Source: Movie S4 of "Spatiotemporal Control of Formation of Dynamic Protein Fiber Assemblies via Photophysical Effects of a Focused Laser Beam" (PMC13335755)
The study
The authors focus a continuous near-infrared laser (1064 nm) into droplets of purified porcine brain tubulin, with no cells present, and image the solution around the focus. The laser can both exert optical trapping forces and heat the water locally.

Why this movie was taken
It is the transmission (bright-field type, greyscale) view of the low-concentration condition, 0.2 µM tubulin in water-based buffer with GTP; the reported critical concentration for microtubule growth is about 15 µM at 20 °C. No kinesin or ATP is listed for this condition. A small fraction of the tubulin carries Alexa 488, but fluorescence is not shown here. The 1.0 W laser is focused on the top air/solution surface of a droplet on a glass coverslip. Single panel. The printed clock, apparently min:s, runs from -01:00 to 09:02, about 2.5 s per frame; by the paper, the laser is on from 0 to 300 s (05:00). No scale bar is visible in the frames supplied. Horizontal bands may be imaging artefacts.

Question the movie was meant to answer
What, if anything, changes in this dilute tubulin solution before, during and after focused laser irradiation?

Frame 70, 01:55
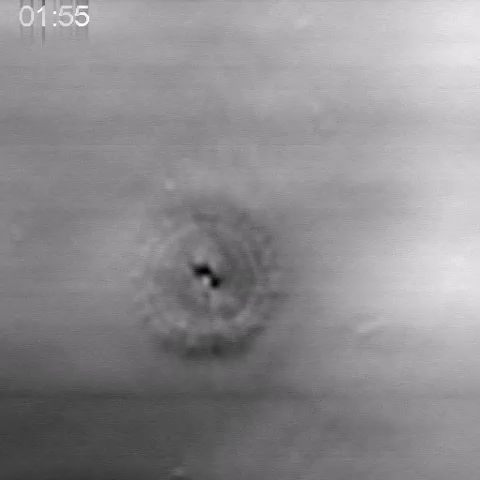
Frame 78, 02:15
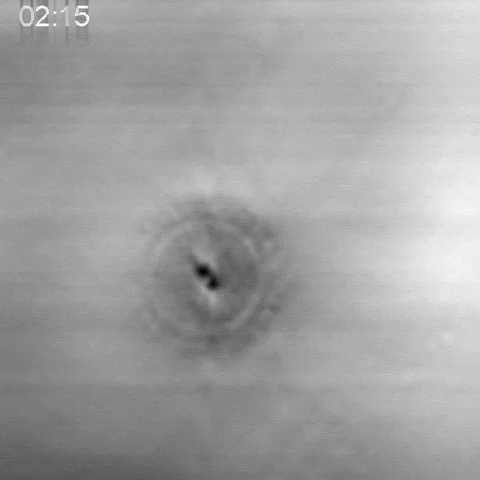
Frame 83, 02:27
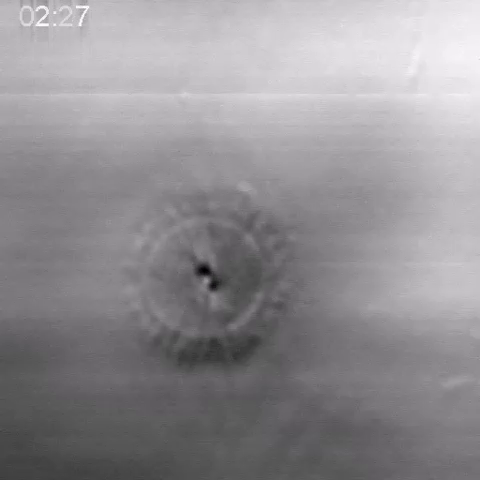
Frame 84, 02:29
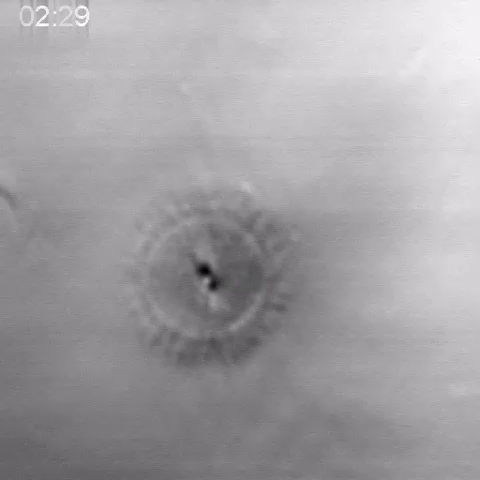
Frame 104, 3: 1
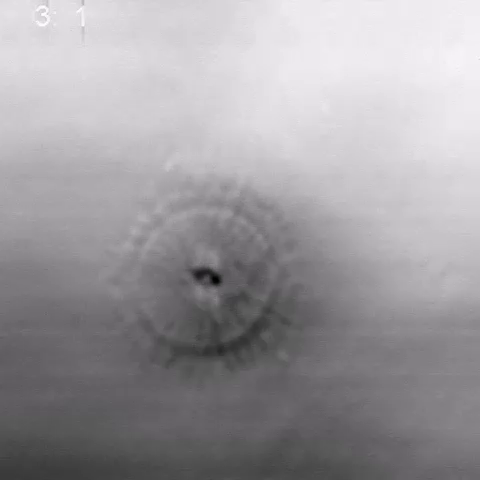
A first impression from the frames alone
Radial, aster-like order develops with no motor, centrosome or added nucleator listed. Seen: the smooth rim becomes toothed by 01:55, texture spreads inside the inner ring by 03:21, striations run from near the core to the edge at 04:31 and 05:32, and long separate strands radiate from the core at 06:09. Inference: tubulin bundles may grow or be flow-aligned outward from one laser-made organising centre. The opposed bright quadrants reported in the polarised companion fit this. Radial wrinkles of an interfacial protein film would also look striated.

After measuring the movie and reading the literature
Laser-gathered tubulin forms a radial sunburst without motors
Where a laser gathers very dilute tubulin into a disk, the disk gradually gains spoke-like radial texture with no motor protein present; the spokes are real, but the paper already reports radial fibre alignment and tubulin is already known to form such sunbursts without motors.

What is missing comes first. No electron microscopy of a 0.2 µM aggregate, no tubulin-free or assembly-blocked control and no polarity marker is available, so what the spokes are made of in this run is inferred.

The sunburst itself is real, and radial order was seen in 4 of 4 irradiated runs, two at each concentration. In this movie the disk is first dominated by concentric rings (orientation index -0.64 at frame 48). Its inner texture turns radial from about 03:35 (+0.15) and peaks at +0.44 at 05:32, while a control patch stays near zero in nearly all frames. Rim teeth exceed pre-laser noise by 00:59-01:08, earlier than the first reader said. Three radial bands turn together by 9 degrees between frames 120 and 128, and consecutive frames correlate at 0.87-0.99. Fixed optics, banding and fringe filtering therefore do not explain the spokes; unfiltered Movie S15 shows similar ones at 20 µM.

Several measurements limit the claim. Spokes cannot be followed from core to rim (correlations 0.07-0.25). The centre test failed at frame 162, and the rim was not radial at 04:31. The 06:09 strands follow detachment, in frames distorted by motion, and their inner zone is not radial. The vivid 04:31 and 05:32 frames are visibility peaks on a steady rise. Fluorescence resolves no spokes.

Labelled tubulin fills the disk to its toothed rim. A separate 0.2 µM run between crossed polars shows lobes with radial stripes, though twofold exceeds fourfold symmetry; 20 µM tubulin gives a clearer four-lobed cross. After release the striated disk is lost from view and a core remains. Reversible microtubule fibres around a partly denatured core fit best (about 75%). A wrinkled film is not excluded: the proof of hollow tubes used 20 µM tubulin on kinesin-coated glass, and catalase and glucose oxidase were present. 'Radial spherulite' is safer than 'aster'.

The main finding is not new. The paper states that fibres align radially around the focus and that 0.2 µM behaves similarly, and shows this in Fig 1d-f. Motor-free radial microtubule spherulites, reversible on cooling, were reported in evaporating droplets (PMC7147791).

Not found in the paper, and from one run only: onset timing, a tooth count rising from 22 to about 34 at provisional 2 µm spacing (filter-sensitive; the strongest mode jumps between 12 and 32), and slow rigid rotation. The printed clock also disagrees with the stated 300 s exposure.

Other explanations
(a) Radially wrinkled, fingered or stressed interfacial protein film, about 13%. For: disk at an air surface, concentric rings, roughly constant tooth spacing (provisional), weak core-to-rim continuity. Against: radial stripes in birefringent lobes, loss of the striated disk after laser-off (by eye), TEM of a related sample. Stressed films can be birefringent, so not excluded at 0.2 µM.
(b) Heat-denatured or amyloid spherulite, about 6%. Heated lysozyme makes radial spherulites (PMC4772699). Against: the corona is gone by 07:00 while the core persists; amyloid should persist.
(c) Co-accumulated catalase (120 U/mL) and glucose oxidase (6 U/mL): by typical specific activities their mass may rival 0.2 µM tubulin (inference). They could add to film or core; untested.
(d) Flow alignment of bundles: the authors suggest convection may help, since alignment was less prominent in 85% D2O. Compatible with the best explanation.
(e) Diffraction, frame-fixed FFT filtering or banding, under 2%: rejected by co-rotation, control patch, and spokes in unfiltered S15. The smooth inner ring itself may be partly optical.
(f) Focus change only: contributes to the vivid 04:31 and 05:32 frames, not the steady rise.

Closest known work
NEAREST, opened: PMC13335755 (source) makes the same claim from the same movie. PMC7147791 (opened): porcine tubulin with GTP and no motor listed for droplet formation forms radial microtubule spherulites with Maltese crosses that vanish within 5 min of cooling. Differs: 180 µM bulk, warming and evaporation, millimetre patterns, many centres, no laser.
PMC4772699 (opened): heated lysozyme spherulites, a non-microtubule route to radial protein order.
Abstract only: PMC10367440 (MAP65/PRC1 condensates nucleate asters, added crosslinker), PMC12569677 and PMC12087825 (optical trapping of other proteins), PMC9464242 (trapped gold assembles in arcs outside the focus).
LEFT AS NEW: only the one-run details of timing, provisional tooth spacing and rigid rotation.

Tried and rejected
Horizontal banding and fringe filtering as source of spokes (sector test, control patch, unfiltered S15). Focus-only explanation (no anticorrelation with ring contrast). Frame-fixed optical pattern (three bands rotate together). Spoke continuity from core to rim: tested, not supported. Best-centre test failed at frame 162. Grid-search centre at 170 landed on an empty region and was replaced by the visible core. The raw 132-to-156 correlation near -0.25 was an 11.8-degree rotation (0.79 inner band after alignment, only 0.47 in the outer band). S5 was judged by eye for spokes: none resolved.

